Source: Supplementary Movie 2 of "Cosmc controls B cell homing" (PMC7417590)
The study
The authors delete Cosmc only in B cells of mice (floxed Cosmc crossed with Mb1-Cre; "BC-CosmcKO"). Cosmc is a chaperone needed to make the enzyme that extends O-glycans, sugar chains on proteins. They study B cell development and traffic between blood and tissues.

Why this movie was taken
It is the knockout example of a pair; Supplementary Movie 1 shows wild-type B cells. Purified BC-CosmcKO B cells were labelled with calcein (fluorescent) and injected into the left femoral artery of an anaesthetised wild-type mouse. The right inguinal lymph node was filmed by intravital microscopy with stroboscopic epifluorescence. The legend says transferred cells appear as bright dots within blood vessels, and that the vessels are "not visible". Single greyscale panel; field of view 1,339 x 1,331 µm. The printed clock, read as h:min:s, runs from 00:08:05.228 to 00:08:53.899, about 49 s. No scale bar is seen in the two frames available.

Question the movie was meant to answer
How do the transferred B cells move through the lymph node vessels, and do they interact with the vessel walls?

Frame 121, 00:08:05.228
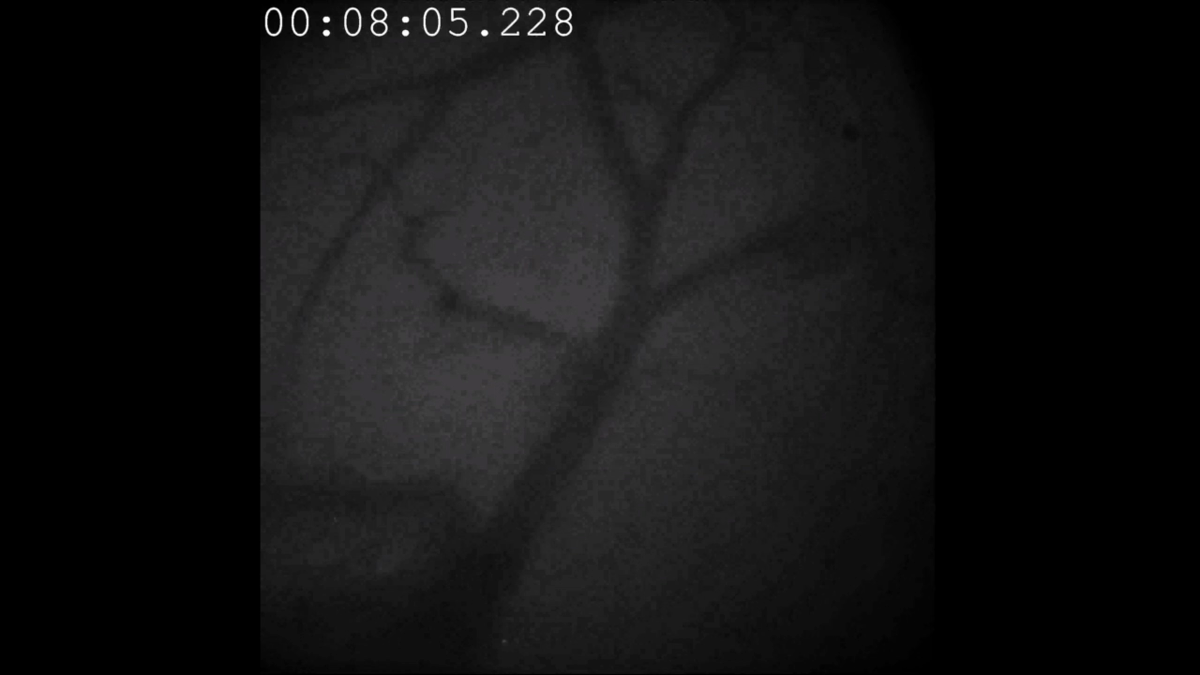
The right inguinal lymph node of a wild-type mouse is probably between passages of transferred cells here: no clear calcein-bright B cell lies in its vessels, and one faint speck near the widest trunk is too weak to call. The legend calls the vessels invisible, but blood reveals them as dark branches, probably because haemoglobin absorbs light that the surrounding tissue returns. Thin branches join a broad trunk, as expected of the node's venular tree, although a still frame cannot give flow direction.

In normal nodes, blood-borne B cells enter through high endothelial venules. L-selectin on the B cell binds sulphated, sialylated glycans on the endothelium, and these short-lived bonds make the cell roll. Chemokines then activate the integrin LFA-1, which grips ICAM-1 and arrests the cell before it crosses the wall.

Here only the injected B cells lack Cosmc. Without it, active T-synthase is not made and O-glycans normally stop at a single GalNAc, the Tn antigen. The host endothelium keeps its own glycans, so altered behaviour compared with wild-type B cells would point to the B cell surface. Rolling cells should move slowly along walls and non-interacting cells at blood speed; this frame shows neither.

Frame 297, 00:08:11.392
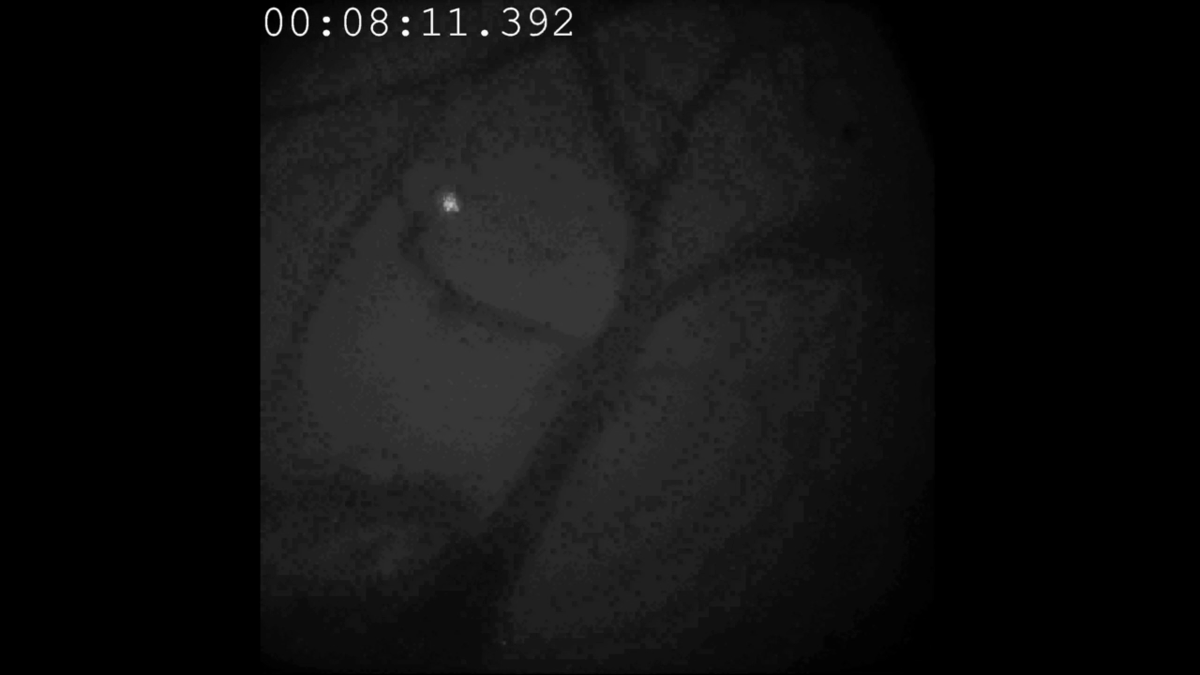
Three transferred B cells now show three kinds of transit. One races in at roughly 600-700 µm/s through a fine, unresolved microvessel that crosses the larger dark vessels, then brakes almost at once. It creeps about 40 µm over three seconds, including a pause of about a second, then covers about 90 µm in the final second toward the curved tributary. Such travel could be selectin-dependent tethering, or a B cell squeezing through a capillary where local flow fluctuates. Its halo is wider than a B cell, suggesting scatter from depth or a small clump.

A second cell drains from a side branch into the broad trunk at about 200-300 µm/s, supporting the venular reading. It slows to about 70 µm/s for 0.4 s before the confluence. In the trunk it nearly stops beside the mouth of the curved tributary for most of the last second, dim and out of focus. Blood flow did not halt everywhere, because the other two cells are moving then, so a brief wall tether is plausible. A sluggish flow layer could do the same.

The third cell crosses the vessel above the curved tributary, heading away from the fork at nearly 3 mm/s. That is far faster than the venular transit, so this vessel probably supplies the node. No cell shows lasting arrest, and three cells cannot reveal an effect of Cosmc loss.

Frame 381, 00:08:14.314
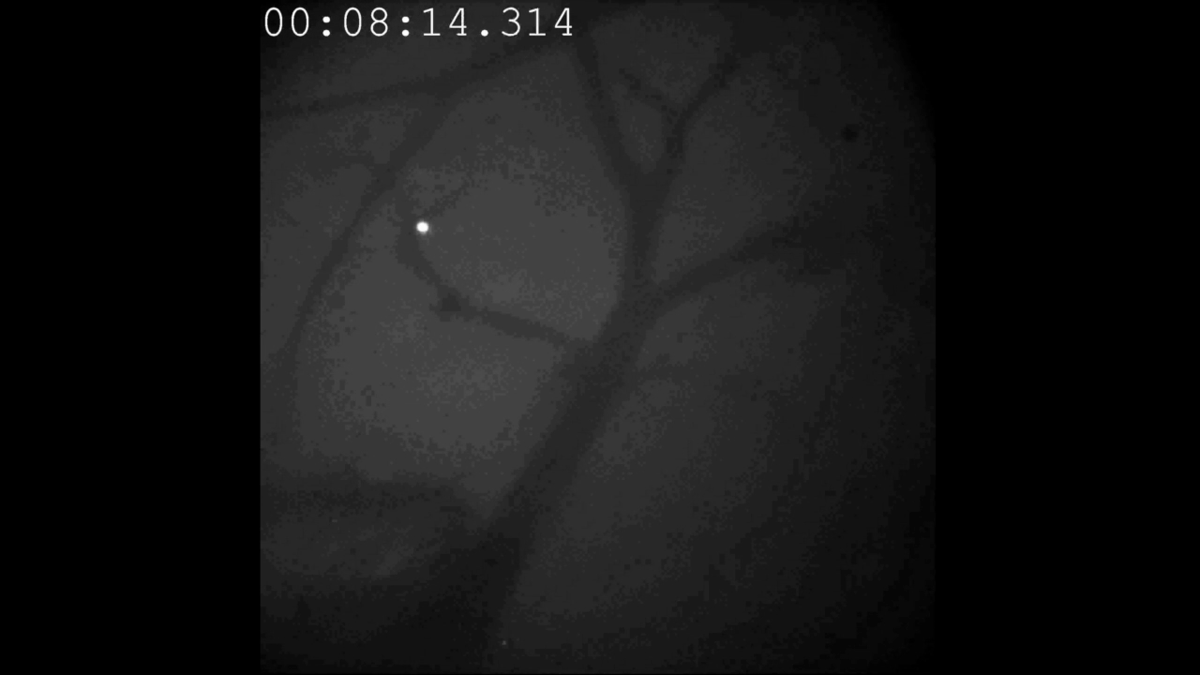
The slower B cell brakes as it reaches the upstream end of the curved tributary, then stays put. It covers about 40 µm in the first 0.4 s, roughly 100 µm/s, then drops to about 10-30 µm/s and barely moves during the final second. A fine dark branch now faintly resolves along its approach, so it probably came through a feeding microvessel into a collecting venule.

In other nodes, selectin-ligand bonds slow lymphocytes in just such postcapillary venules, and the slow phase falls within typical rolling speeds. Contact with the venule wall is therefore more plausible than before. Slower flow where the channel widens, or a tight fit at the junction, could also stall it. A one-second stop is too brief to call integrin-mediated arrest; release or persistence will decide.

Its signal tightens to one compact spot, favouring a single cell coming closer to focus and weakening the earlier clump reading. If the wall is holding it, Cosmc loss has not abolished all capture.

The B cell that had paused in the trunk lets go and moves down it at about 200 µm/s, fading from view about a second before the end. Its hold was brief, as a tether would be.

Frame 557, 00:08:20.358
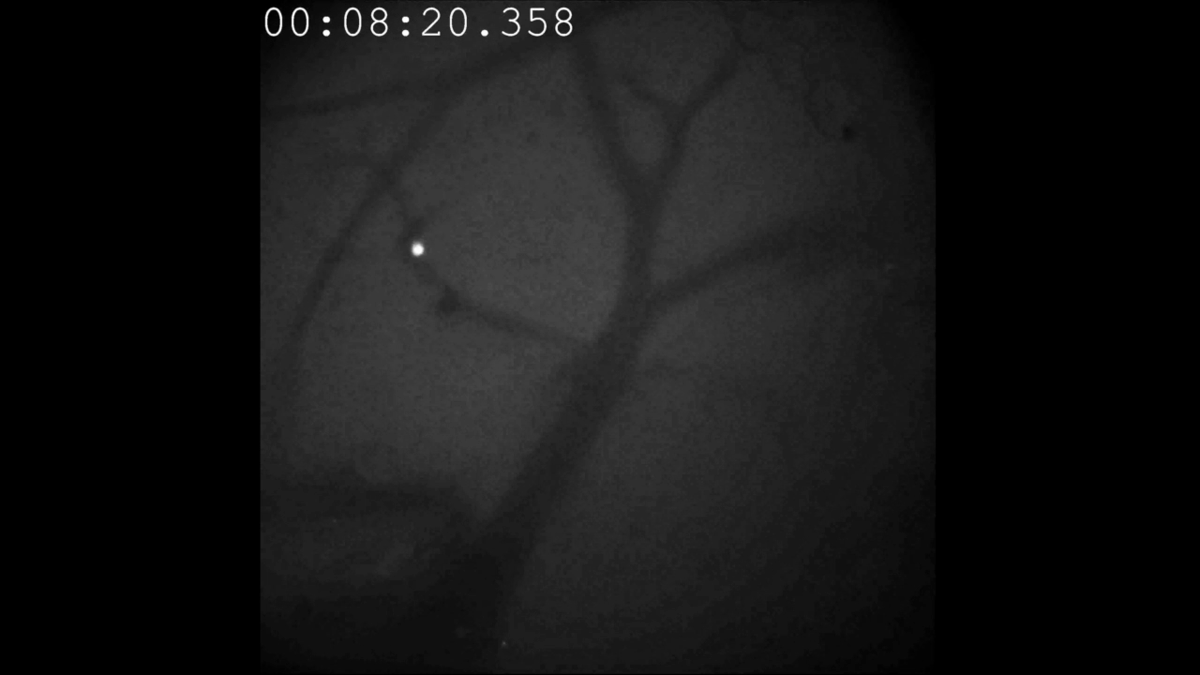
The slow B cell lets go of its stop, which lasted nearly three seconds in all, but is not carried off. It creeps about 45 µm into the curved tributary, moving at roughly 15-30 µm/s for about 1.5 s, then sinking until it hardly moves in the last two seconds. Its earlier stop was therefore not firm arrest. Slow travel over six seconds fits rolling better than a brief collision, with selectin bonds breaking at the rear as new ones form ahead. The new stall could be integrins beginning to grip, but slow flow or a tight fit in the bend would look similar.

A second, fainter B cell runs down the right-hand fork at roughly 200-300 µm/s. It speeds up to about 550-700 µm/s once it joins the trunk and leaves without a pause. The right-hand fork therefore drains into the trunk, and blood moves faster in the trunk than in this feeder. That contrast does not measure flow in the small tributary. If the slow cell is rolling, Cosmc loss has spared at least some adhesion; how often that happens needs many cells and the wild-type movie.

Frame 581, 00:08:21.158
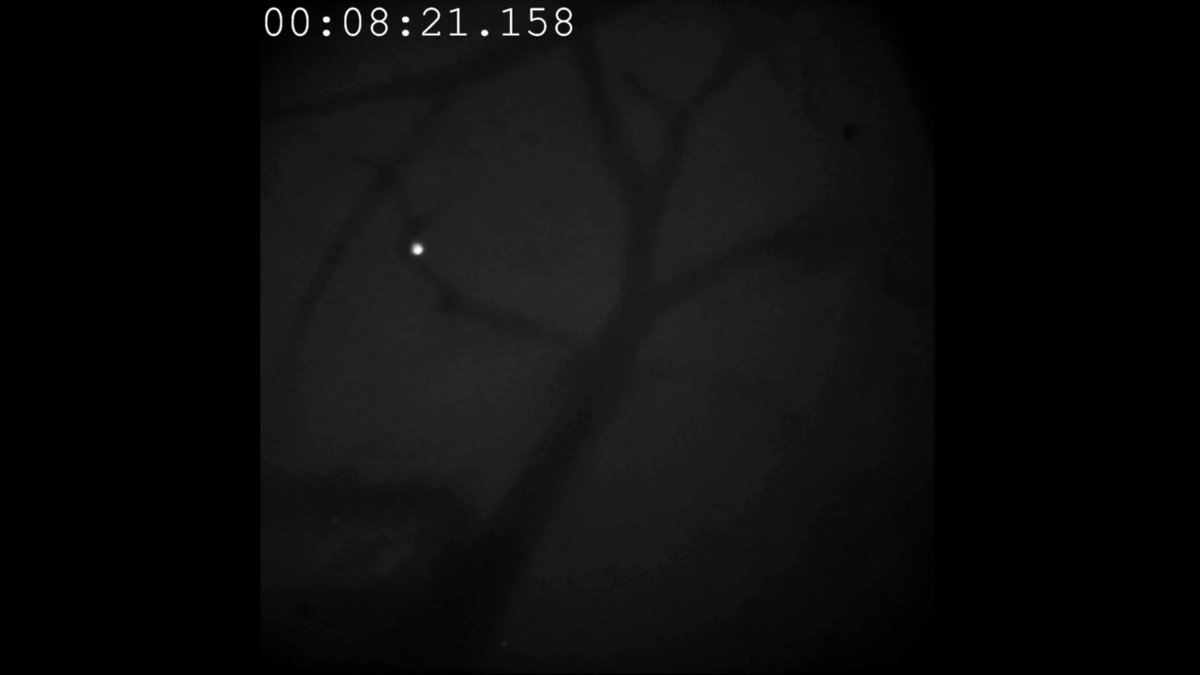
The slow B cell stays put in the curved tributary, moving less than about 2 µm in 0.8 s, so its earlier deceleration has become a stall. The dimming of cell and tissue together is a change in illumination or exposure, not calcein loss.

The stall fits a B cell passing from selectin-mediated rolling to integrin grip, in which chemokine signalling makes LFA-1 hold ICAM-1. It is still no longer than the cell's earlier stop, which ended in release, and sticking is usually scored in such experiments only after some 20-30 s. Blood darkens the tributary beyond the cell, so the channel is not empty, but that does not prove blood is flowing. No second B cell passes through this branch to show whether flow is pulling on the stalled one, so local stasis or a tight fit remains possible. A passing cell, or a much longer hold, would separate these.

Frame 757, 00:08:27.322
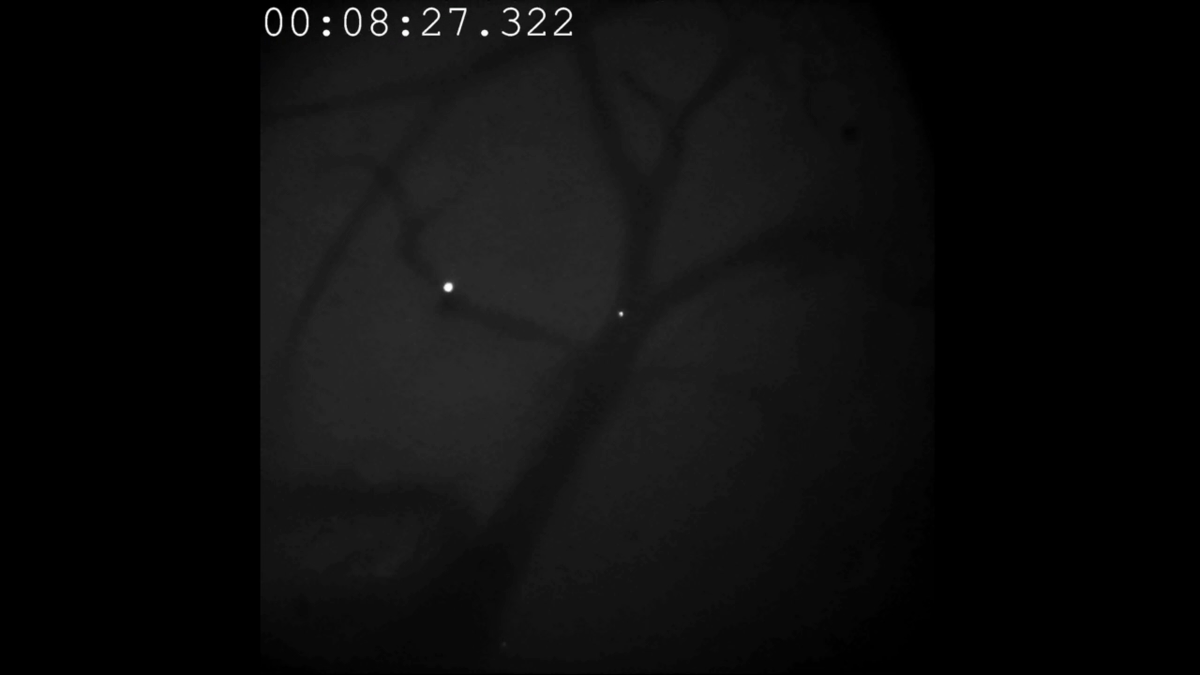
The slow B cell lets go of its second stall, so that stall was a pause in rolling-type travel and the integrin-arrest reading did not hold. The cell advances about 90 µm down the curved tributary, mostly at about 20-40 µm/s, before braking sharply near a dark side stub. There it moves only about 2 µm in the final two seconds.

Typical rolling speeds, broken by repeated stops, are what short-lived L-selectin bonds would give if the number holding the cell rises and falls. In another study of the mouse inguinal node, T cells rolled in the smallest venules at a median of 37 µm/s [PMC5199197]. The endothelial ligands come from the wild-type host, so this bond could survive Cosmc loss in the B cell. The new stop also lies at a bend and probable junction, so local flow or a tight fit could still be responsible.

Blood sweeps another, dimmer B cell down the left fork branch and into the trunk at about 550-750 µm/s, covering more than 500 µm in the last 0.8 s without a pause. This shows the left branch draining into the trunk. The cell is not in the slow cell's branch, so flow there remains untested.

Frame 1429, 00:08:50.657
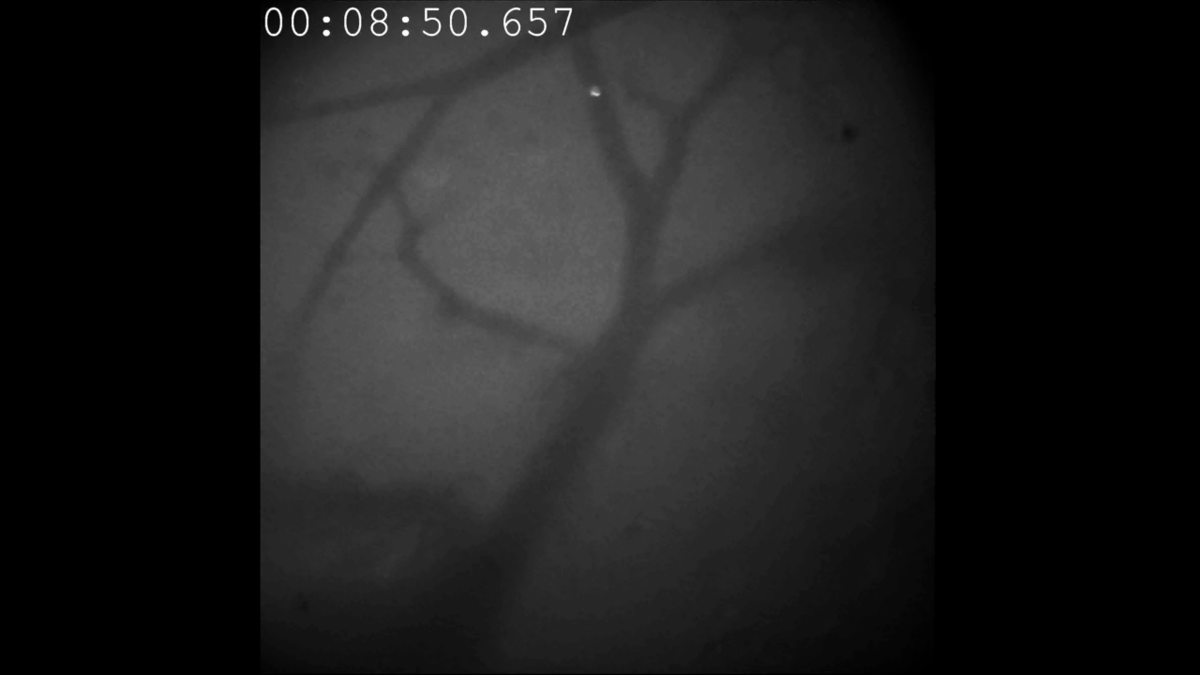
Blood finally sweeps the slow B cell out through the trunk, so its third hold also failed to become lasting arrest. It leaves the side stub near 08:28.5, after about three seconds, and works down the curved tributary at about 10-60 µm/s with further pauses, one lasting a second near 08:34. Over its last 100 µm in the tributary it accelerates to nearly 500 µm/s, enters the trunk near 08:35.6 and rides off at about 650 µm/s.

That jump inside the tributary suggests blood there could have carried it much faster all along, so the wall was probably holding it back. Changing flow is a weaker explanation, though the speed-up lies close to the mouth. Since first slowing down, it took 29 s to travel about 730 µm, about 25 µm/s. That is a typical rolling pace, and no stop lasted much over three seconds. Selectin-like tethering without stable LFA-1 grip is now the better reading, but one cell cannot show that Cosmc loss weakens arrest.

At least two other B cells reach the trunk, one by the left fork near 08:44 and one by the right side branch near 08:47.6, and pass at roughly 600-700 µm/s without stopping. Several cross the vessel above the tributary at about 2-3 mm/s. Another runs down the neighbouring vessel near 08:41.4 at about 1.3-1.5 mm/s, away from that upper vessel. Flow that fast, dividing as it goes, makes these two probably arterioles. No other B cell is seen in the curved tributary. At the end one has just appeared in the left fork branch, too briefly to judge.

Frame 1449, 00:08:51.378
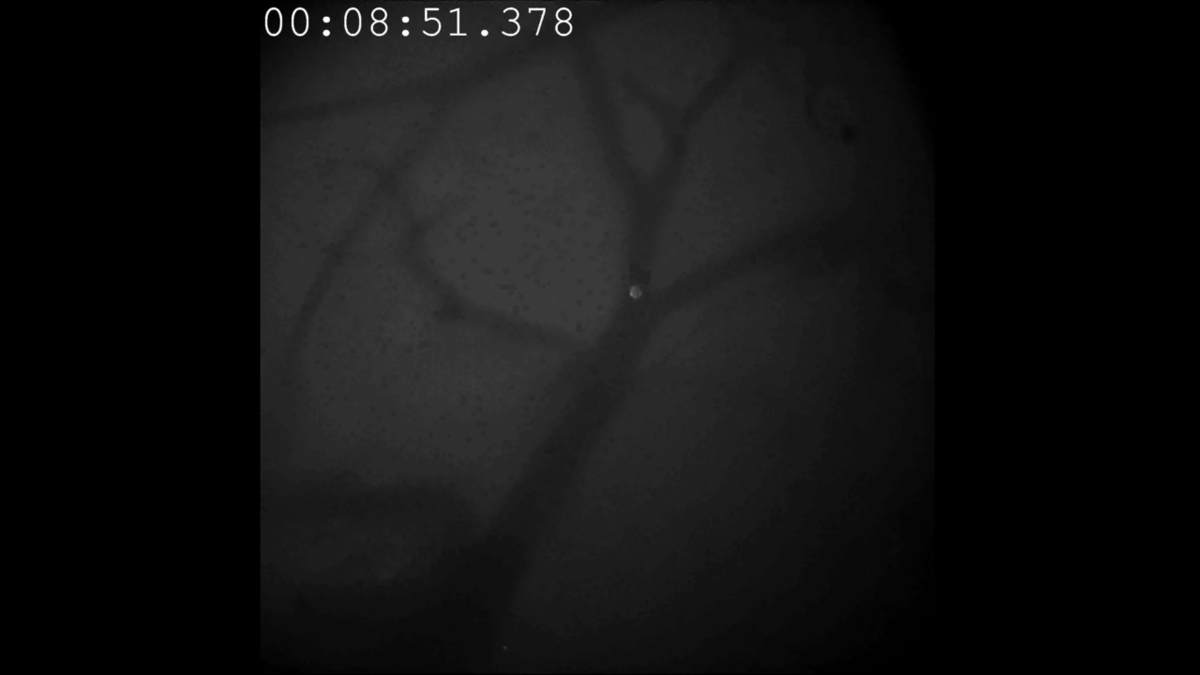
A transferred B cell is now swept through the node's larger venules at blood-like speed, which answers the open question about the cell in the left fork branch. It passes through the confluence into the trunk, covering about 400 µm in 0.72 s, and holds roughly 450-700 µm/s with no pause. That is more than tenfold the slow cell's pace and far above typical rolling, so this B cell is probably carried freely by blood, though contacts too brief to resolve can't be excluded. It follows the same left branch into the trunk as earlier fast cells, which supports the venular reading.

The two cells travelled in different vessels, so the contrast need not reflect different adhesiveness. In normal nodes, L-selectin ligands are concentrated in the smaller, high-endothelial venules, and even wild-type lymphocytes adhere little in the larger collecting venules, which lack them [PMC5199197]. This transit therefore says little about Cosmc loss. No B cell enters the curved tributary.

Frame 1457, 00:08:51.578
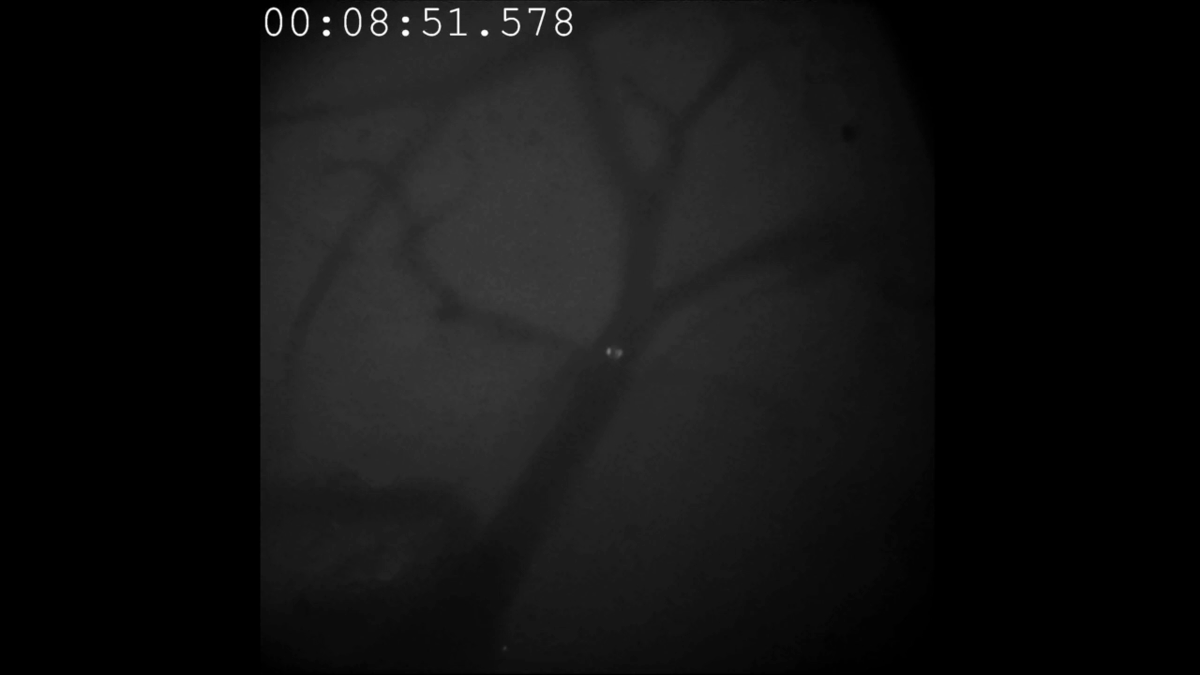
The same B cell keeps riding the blood down the trunk and passes the mouth of the curved tributary without pausing or turning in. It covers about 130 µm in 0.2 s, at roughly 680 µm/s and then 570 µm/s. The small drop is close to measurement error. If real, it would fit slower flow as the trunk widens just as well as a brief wall touch, and it is nowhere near rolling speed.

The signal now has two lobes about 20 µm apart, lying mostly across the direction of travel. Two B cells moving abreast are possible. However, one cell out of focus could also split this way, and the earlier ring-like outline makes that more likely.

A faint speck at the trunk's far downstream edge stays fixed while blood carries this cell along. It could be a stuck B cell, but it is too small and dim to separate from debris, so it is not evidence of adhesion.

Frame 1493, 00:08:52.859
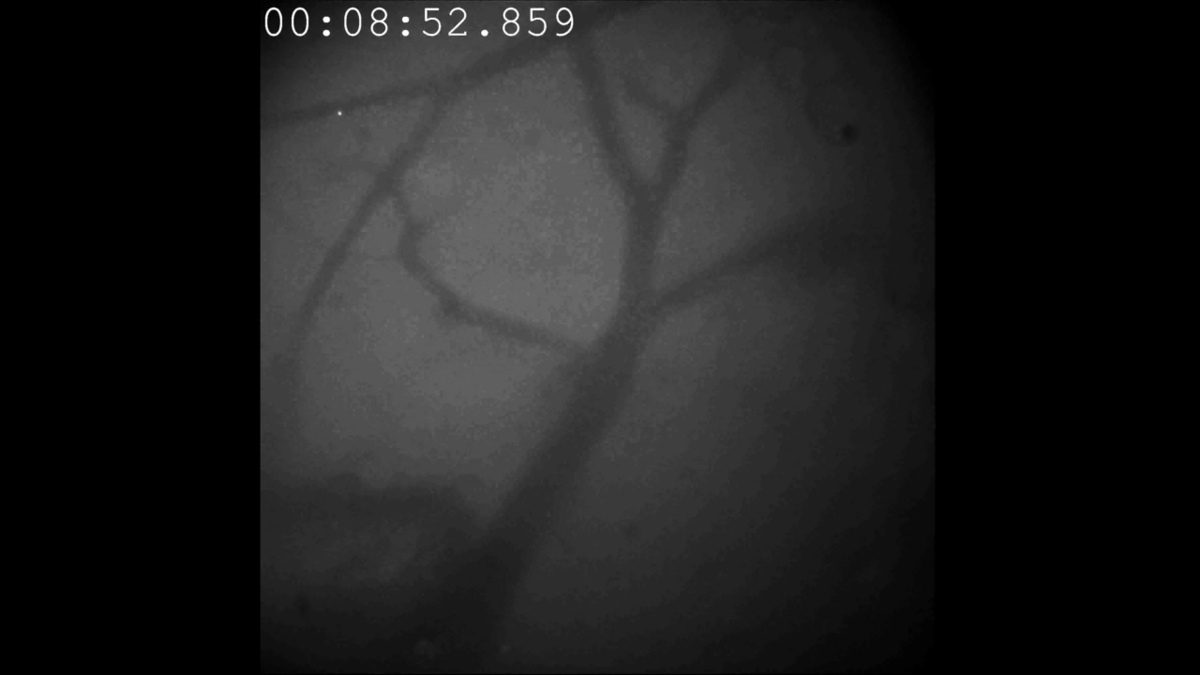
Blood carries the B cell the rest of the way down the trunk without any visible tether. It covers about 600 µm in roughly a second, mostly at about 500-750 µm/s, and has left its last clear position by the end; a faint ring farther downstream may be the same cell out of focus. Its signal becomes one compact spot as focus improves, so the earlier two lobes were almost certainly one blurred cell, not two moving abreast. The large trunk probably acts as an exit route here: fast flow leaves little time for bonds to form, and wall ligands are expected to be sparser. Vessels that seem to narrow are sharpening with focus, not constricting.

A different B cell now appears in the vessel above the curved tributary. It is faint where the neighbouring vessel branches off and brighter about 180 µm farther along 0.12 s later, if both sightings are one cell. It is therefore carried away from the fork at about 1.5 mm/s, much too fast for rolling and in line with arteriolar flow in that vessel. Nothing here isolates an effect of Cosmc loss.

